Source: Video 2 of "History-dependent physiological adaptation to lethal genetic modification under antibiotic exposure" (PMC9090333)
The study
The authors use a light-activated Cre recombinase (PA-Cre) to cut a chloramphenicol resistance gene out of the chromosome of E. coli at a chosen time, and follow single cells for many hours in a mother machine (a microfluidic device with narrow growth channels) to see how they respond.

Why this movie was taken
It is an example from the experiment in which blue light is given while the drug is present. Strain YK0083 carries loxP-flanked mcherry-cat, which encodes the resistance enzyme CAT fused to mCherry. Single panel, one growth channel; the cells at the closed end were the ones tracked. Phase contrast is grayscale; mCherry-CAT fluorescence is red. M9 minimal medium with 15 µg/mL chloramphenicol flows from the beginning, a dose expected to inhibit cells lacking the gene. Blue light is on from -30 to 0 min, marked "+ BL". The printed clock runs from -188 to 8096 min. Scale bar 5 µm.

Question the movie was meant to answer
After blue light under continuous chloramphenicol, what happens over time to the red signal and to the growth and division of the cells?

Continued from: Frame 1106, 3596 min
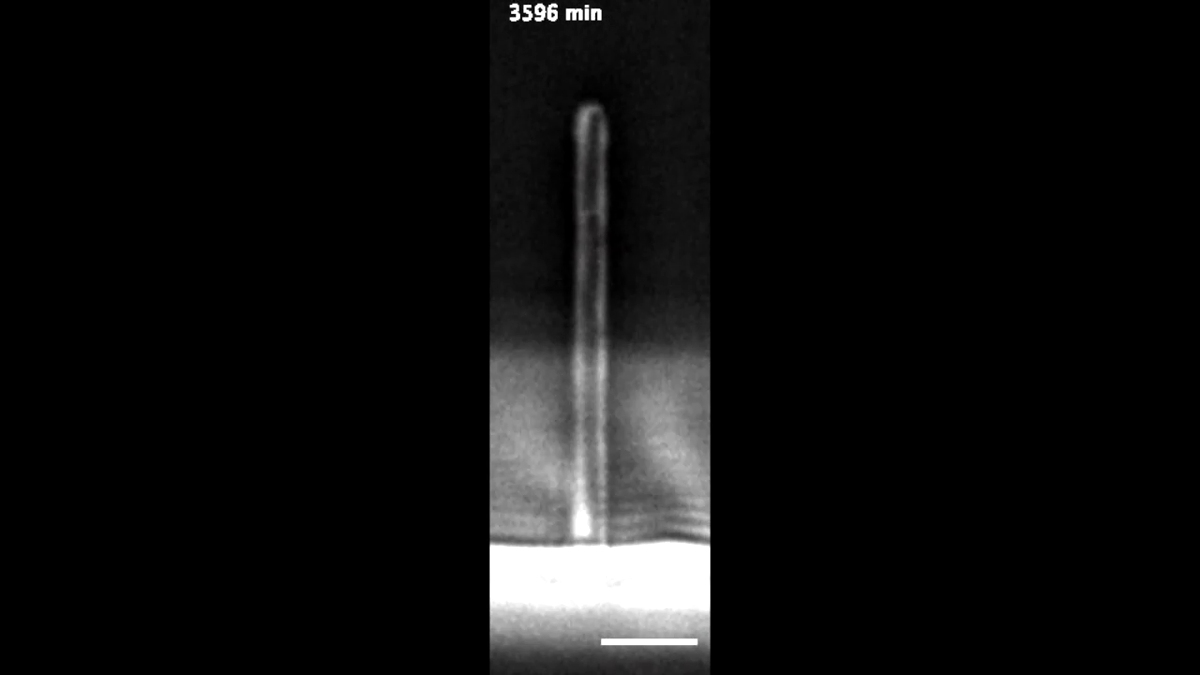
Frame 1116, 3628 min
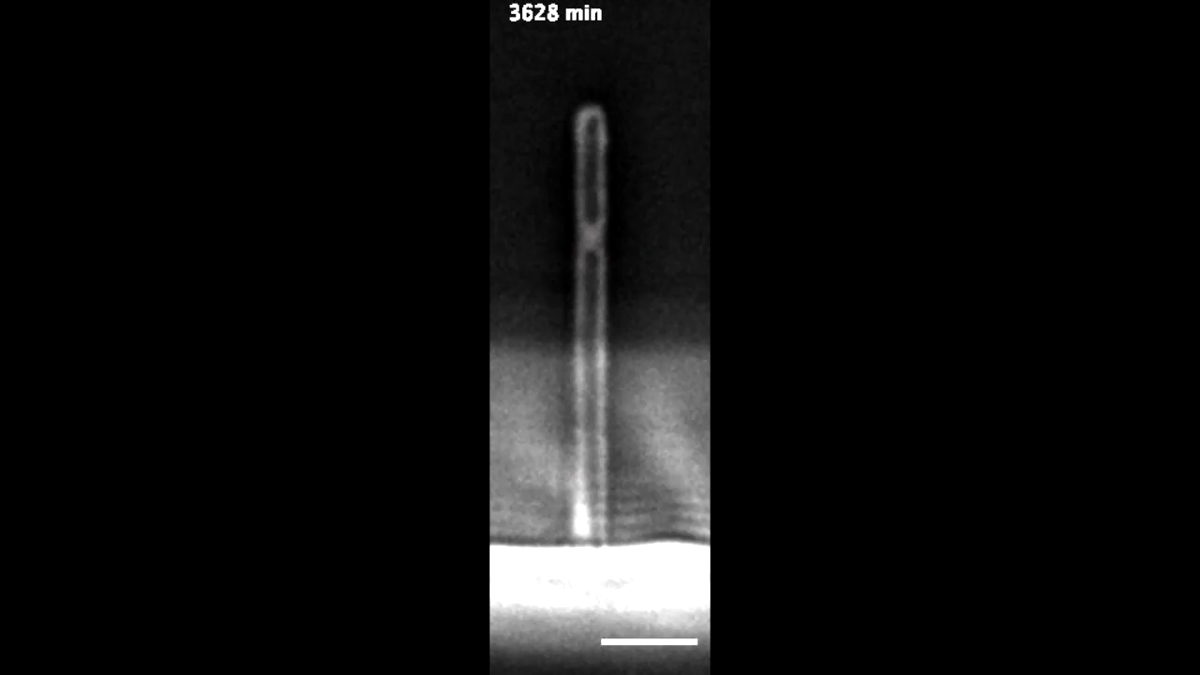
The division in the closed-end lineage is now complete: the two daughters have come apart as independent cells. At 3596 min only a thin line crossed the column. By 3612 min a clear gap separates the rods, and at 3628 min each has a rounded new pole facing the other, so the boundary I called a probable division was a real septum. Late divisome proteins and hydrolases have presumably split the shared wall, which suggests the cell has regained enough protein synthesis to finish cytokinesis as well as to elongate.

The outer daughter's new pole moves about 1.8 µm toward the mouth in the first 16 min and then barely moves. At the slow growth rate seen so far, elongation could supply only a few tenths of a micrometre, so most of this is sliding once the attachment is broken.

The inner daughter slides too, but less: its new pole ends about 0.7 µm farther out while its old pole draws back slightly from the closed end. It may also be a few tenths of a micrometre longer, though a focus change limits that measurement. mCherry-CAT remains undetectable.

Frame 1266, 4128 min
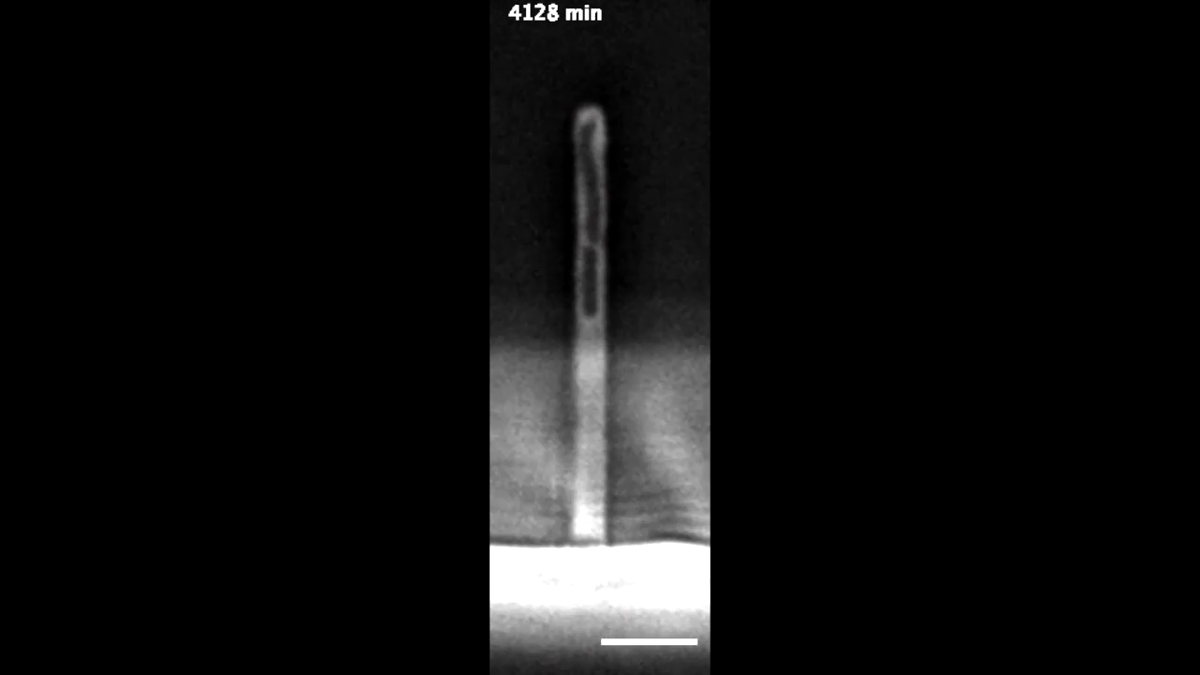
Recovery now separates the two sides of that division: the closed-end daughter keeps proliferating, while its long sister appears to die. By about 3660 min the inner daughter has divided again, unequally, into rods of about 3.5 and 2.4 µm. By 4128 min these reach about 6.2 and 3.7 µm, so their combined length doubles in roughly 9 to 11 hours, much as before. Growth is slow but steady, and division is shortening what had been a filamentous lineage.

The long outer cell pales where it lies by 3880 min, is patchy by 3964 min and gone by about 3995 min. Its neighbours stay dark, so focus loss is unlikely; it probably leaked or lysed, and any remnant washed out. This differs from the apparent washout of intact cells earlier, and shows that completing a division did not guarantee lasting recovery. Envelope failure or damage in the filament is possible, but the cause is not visible.

The survivors still show no mCherry-CAT, so their growth does not reflect visible return of the enzyme.

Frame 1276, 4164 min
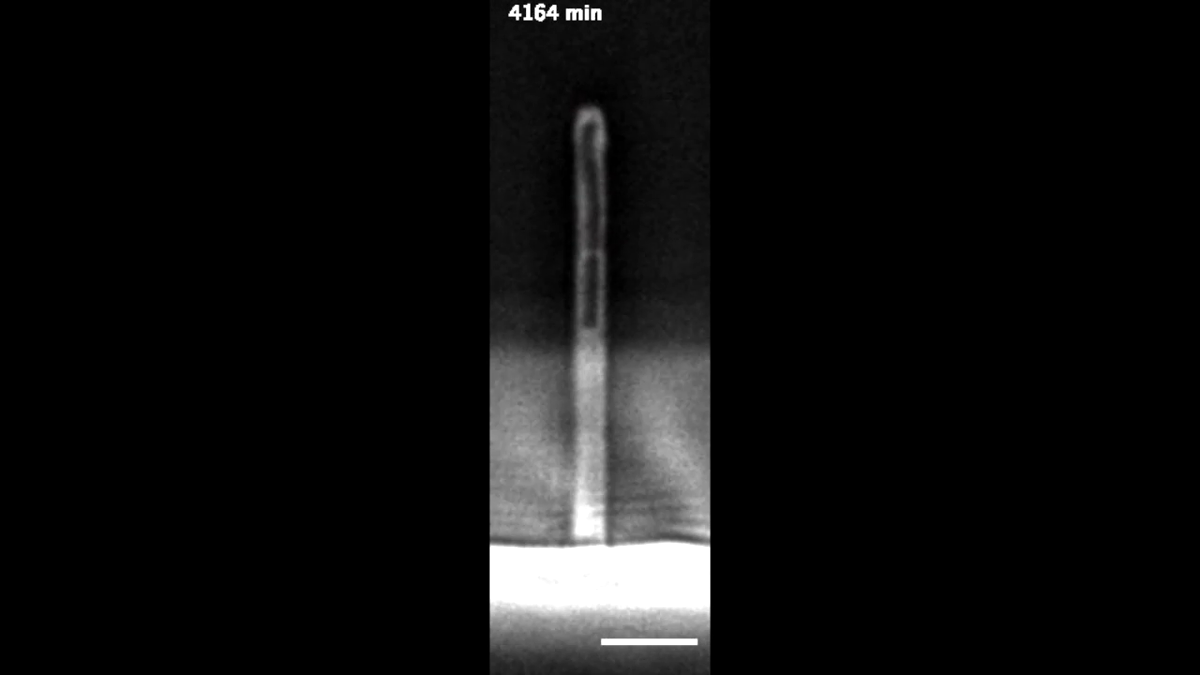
The two closed-end survivors keep elongating in chloramphenicol at about the pace of their recent recovery. Over 36 min, measured against the channel's closed end, the boundary between them moves roughly 0.3 µm toward the mouth and the outer cell's free pole about 0.5 µm. The inner rod therefore probably supplies a little over half the advance, pushing its sister ahead, while the outer rod adds perhaps 0.2-0.3 µm of its own. A combined length doubling every 9 to 10 hours predicts about 0.4 µm, so growth alone can account for most of this movement. Small sliding and focus error are comparable in size, so the interval cannot show that growth is speeding up.

Both rods stay dark and intact, with no sign of the paling that preceded their long sister's disappearance. Neither has a clear new septum, and mCherry-CAT remains undetectable. Translation is evidently sufficient to sustain growth in both daughters, although what protects it remains unseen.

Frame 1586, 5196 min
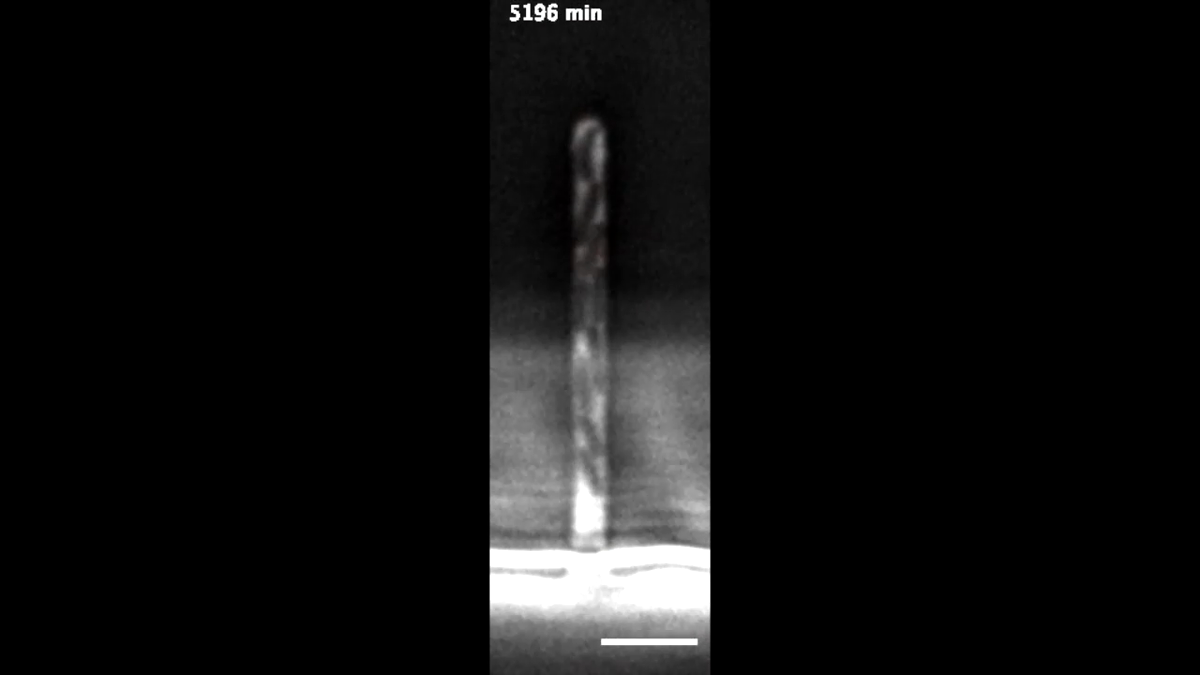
The closed-end lineage has moved from slow survival to sustained proliferation in chloramphenicol. The inner of the two rods divides at about 4180 min, and the three cells become roughly seven short ones, filling about 17 µm, by 4512 min. Cell number rises faster than column length, so division is catching up with the delayed growth and cutting the long cells back to rods of about 2-3 µm, short enough to tilt in the channel. The restored translation evidently supports repeated septation, perhaps after ribosome content and cell-cycle control readjust.

The progeny nearly reach the mouth by 4680 min, and from then on the channel exports cells. The outermost is lost at about 4710, 4845, 4930, 5060 and 5180 min, apparently into the flow, and each time the column pushes back out toward the mouth. Growth therefore keeps replacing washout, although straightening of tilted rods adds to each advance. The closed end stays occupied, so the lineage persists.

A trace of mCherry-channel signal appears among inner cells, around a twentieth of the starting level. Autofluorescence or background could explain it, so it does not demonstrate renewed CAT synthesis, though it makes the no-signal evidence less absolute. Blur prevents a reliable cell count at 5196 min.

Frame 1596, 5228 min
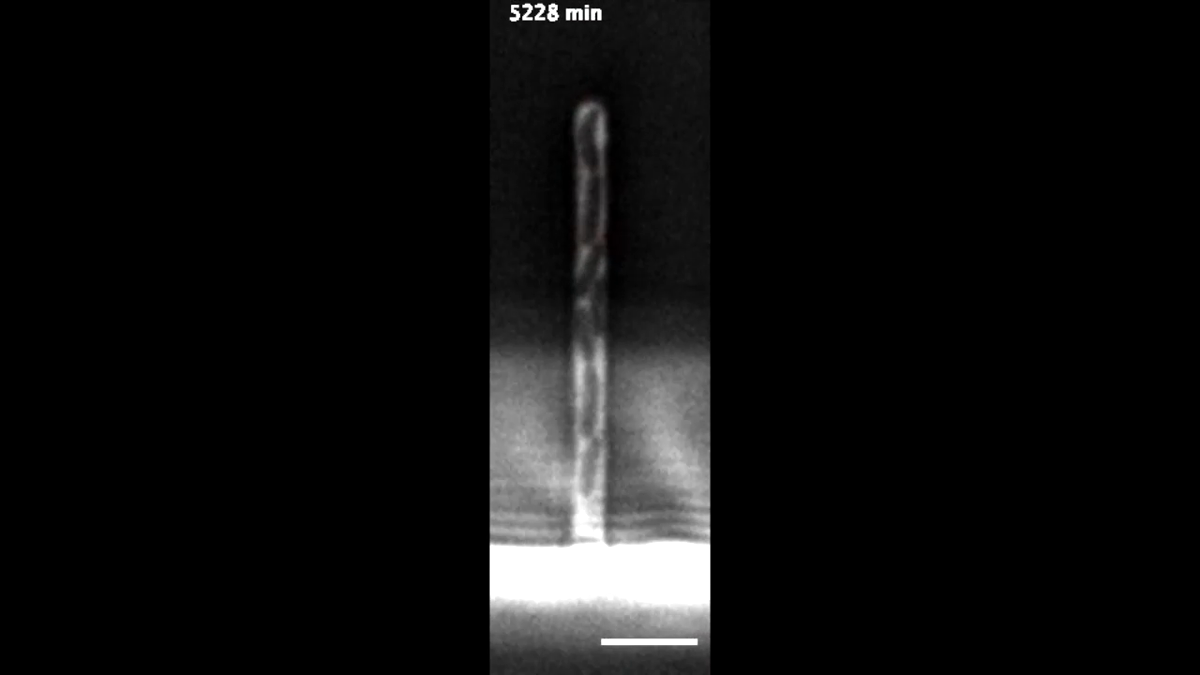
The lineage keeps its column packed in chloramphenicol, but half an hour is too short to read its growth from the outer end. Measured against the mouth, the outermost cell's free pole finishes only about 0.4 µm farther out, after drawing back slightly in between. Elongation across a 20 µm column doubling every 9 to 10 hours would add about 0.8 µm in 32 min. Rearrangement of tilted rods, which can shorten or extend the column without changing biomass, is large enough to hide the difference, so this interval neither supports nor weakens continued growth. The late focus change limits precision too.

The sharper view now resolves about six rods, mostly 2-4.5 µm long, so the survivors are still dividing at moderate lengths rather than returning to filaments. No new division can be followed here. The faint mCherry-channel trace lies mainly along cell and channel edges rather than filling cell bodies. That favours background over renewed CAT synthesis, which would give diffuse cytoplasmic signal, and leaves protection without visible enzyme as the better reading.

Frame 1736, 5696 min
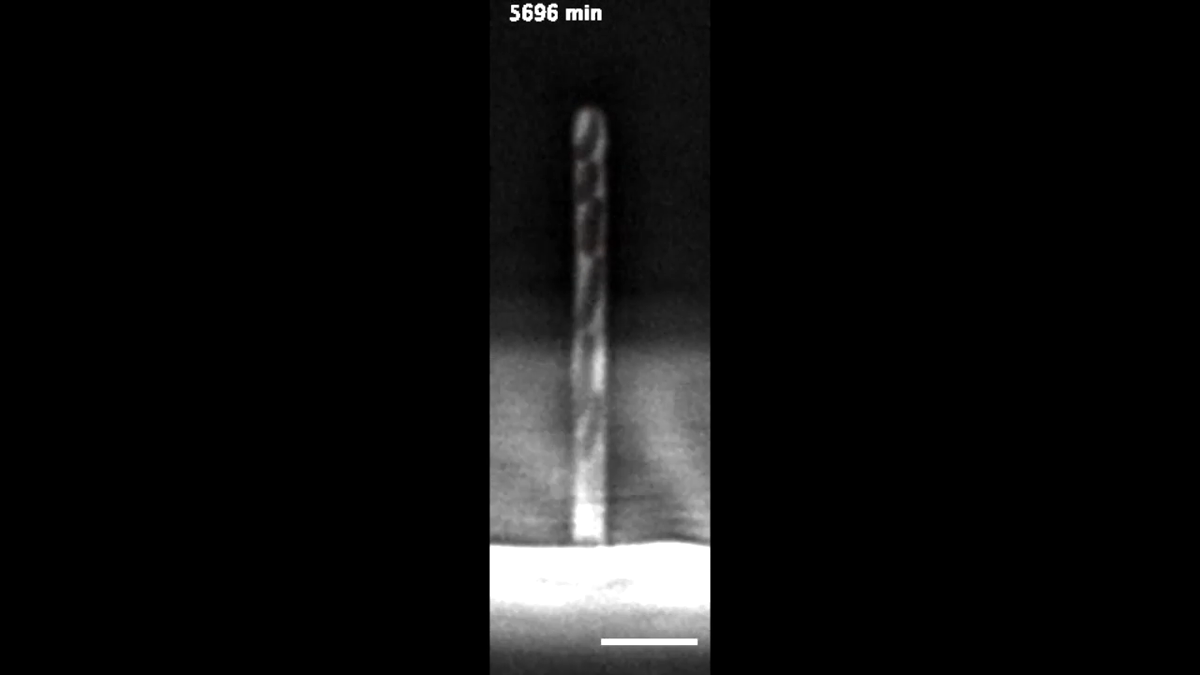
The lineage is now cycling steadily: the closed end keeps supplying cells, and the mouth loses about as many. The outermost rod disappears at about 5260, 5460, 5510, 5645 and 5695 min, each time without a visible remnant and so probably into the flow. Between losses the column's outer end advances about 4 µm in 2-3 hours, as expected for 17-21 µm of cells doubling in roughly 6-12 hours; straightening of tilted rods adds uncertainty. The shorter column at 5696 min therefore reflects washout, not renewed arrest.

Two rounds of septation are likely at the closed end. The innermost rod becomes two short cells by about 5260 min; the one kept there lengthens from about 2 to nearly 4 µm by 5612 min, then appears divided again by about 5645 min. Translation evidently supports growth and cytokinesis at similar paces.

The faint mCherry-channel trace stays mainly at one place while cells move past, strengthening the case for background over renewed CAT synthesis.

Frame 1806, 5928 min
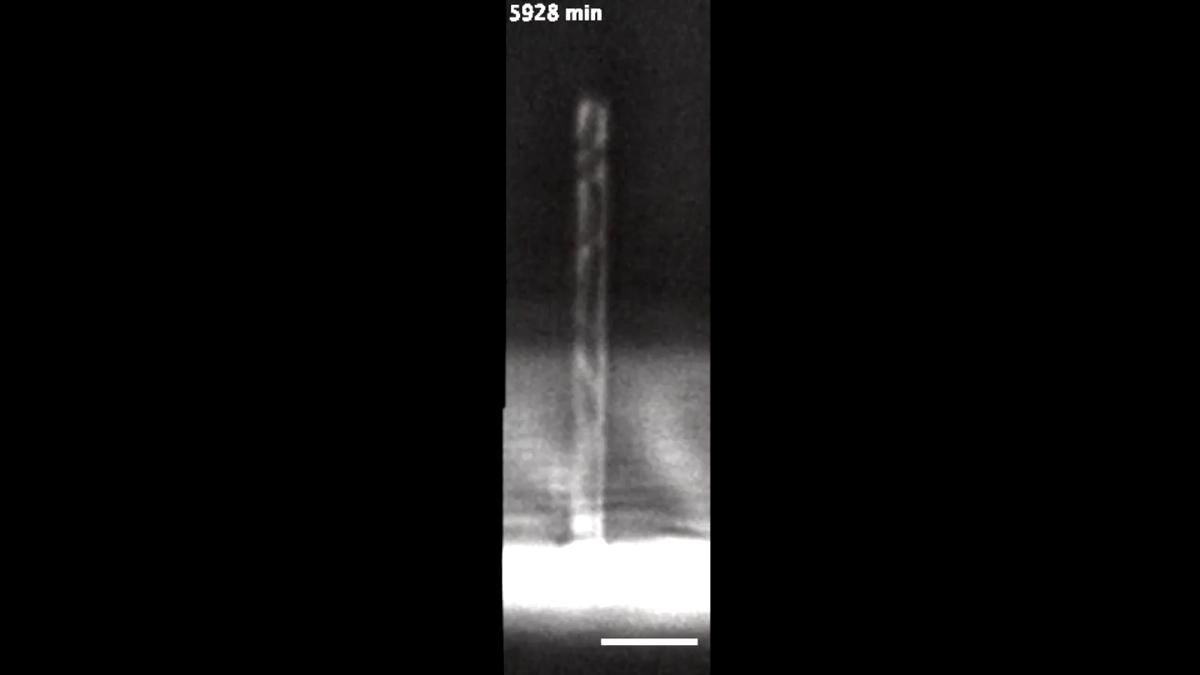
The closed-end lineage keeps growing and dividing in chloramphenicol, and its pace now looks slightly faster than before. The four innermost cells at 5696 min span about 12 µm; by 5896 min the same cells and their progeny span about 16 µm, a doubling time near 7 hours. Some straightening may contribute, so the gain over the earlier 8-10 hours is tentative.

Septation keeps up with this growth. The fourth rod appears as two cells by 5780 min, and the innermost, after slight lengthening, appears divided by 5844 min, with a short daughter pushed outward. The next two rods lengthen from about 2 and 3 µm to 3 and 4 µm.

The two outermost rods advance toward the mouth, then disappear one after the other by 5844 and 5896 min, probably into the flow, so the shorter column again reflects export. The cells' paleness at 5928 min is shared by the channel walls, pointing to lost focus rather than lysis. mCherry-CAT shows no convincing return.

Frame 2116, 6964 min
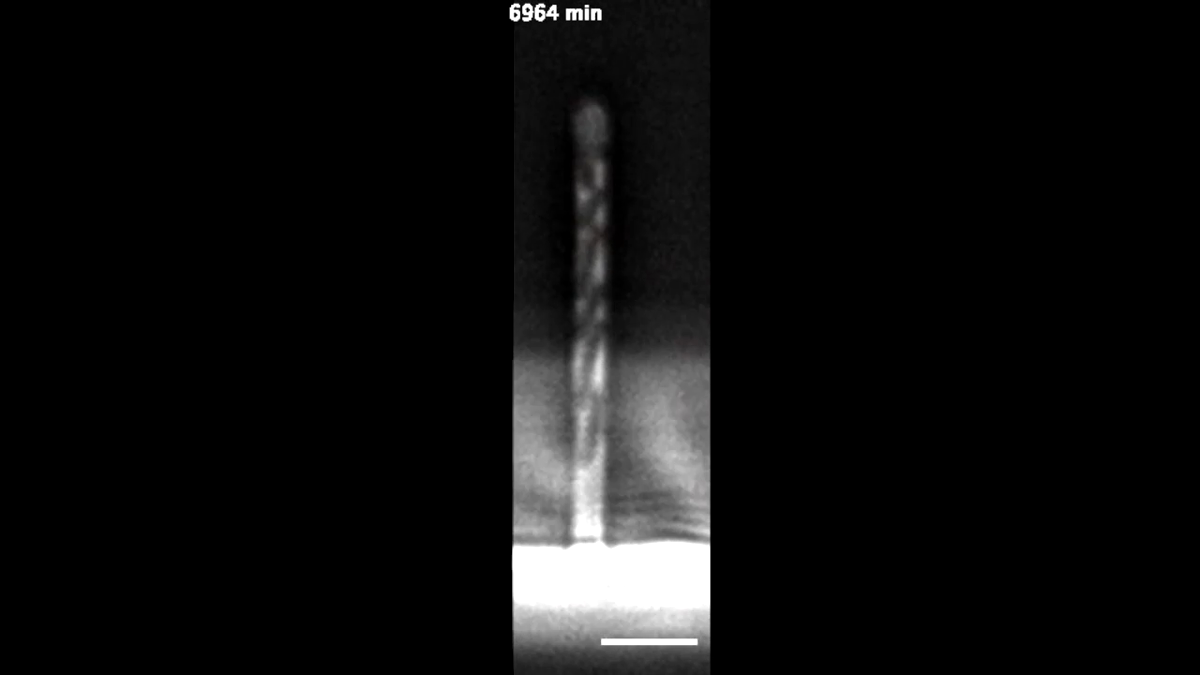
The lineage keeps proliferating, although the cells at the closed end become hard to resolve. A tilted rod is distinct there at 6096 min; by 6280 min the innermost 2-2.5 µm is a pale haze, and it stays so through most of the time to 6964 min. Nearby cells remain sharp. The closed end looked equally hazy between about 60 and 600 min, when it carried as much mCherry-CAT as its neighbours, so the haze does not mean that the cell has died: living cells overlapping or lying out of focus give the same appearance.

The closed end also seems to keep supplying cells. From about 6680 to 6900 min the first clearly outlined gap between cells moves outward from about 1.7 to 3 µm, and by 6913 min a short rod is visible inside it. Farther out, two rods about 5 µm long at 6280 min give way by 6612 min to many shorter cells, often tilted or side by side. The outermost cell is lost and the column refills several times, so septation continues and growth offsets washout, though the rearrangements prevent tracing every division.

The faint mCherry-channel trace again lingers mainly at one place, so continued growth still comes without convincing return of CAT.

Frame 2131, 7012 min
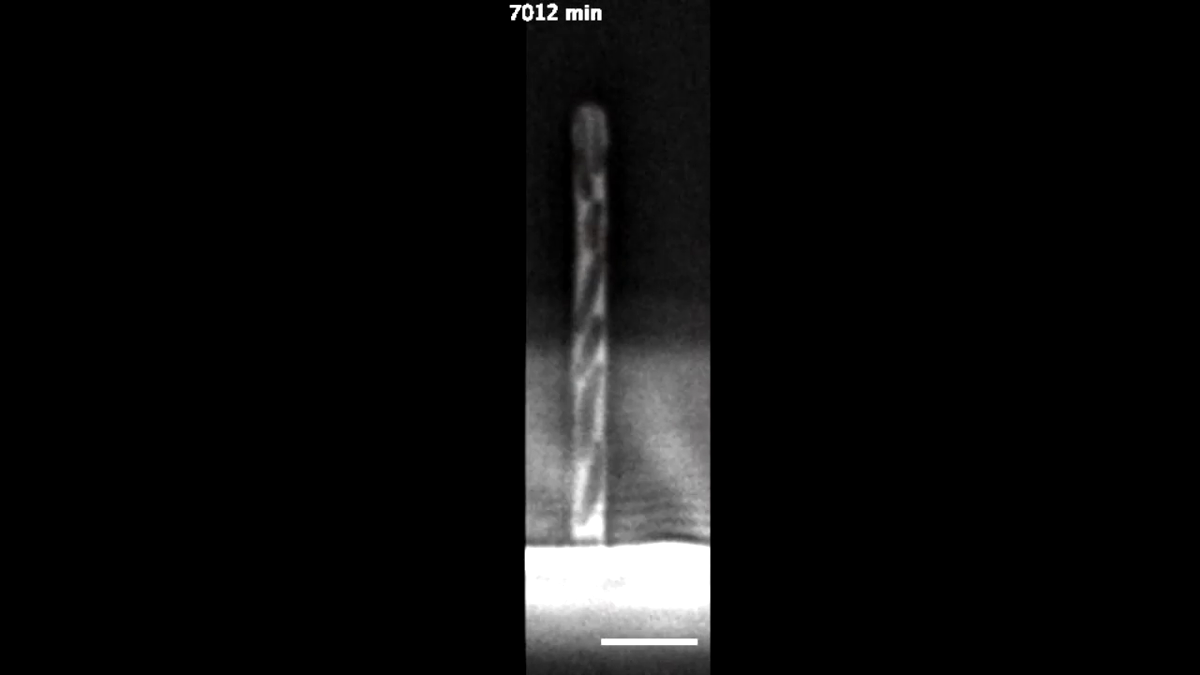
The cells keep growing in chloramphenicol and push the column toward the mouth. The outermost rod's leading pole is clear from 6980 min, and by 7012 min it has covered roughly half of the remaining space, about 0.7-0.9 µm. A column of about 20 µm doubling in 7-10 hours would add 0.8-1.1 µm in that time, so elongation alone could account for it. The apparent advance before then is less secure because focus sharpens, and straightening of tilted cells could also contribute.

About six rods, mostly 2-4 µm long, now lie in a zigzag, so septation still prevents filaments. No new division can be followed.

The closed end stays pale even as its neighbours sharpen, but by 7012 min faint parallel outlines run along it. Two slender cells lying side by side would look like this, which favours living, overlapping cells over an empty space or a dead one. The faint mCherry-channel trace remains in place as cells pass, giving no evidence of renewed CAT.

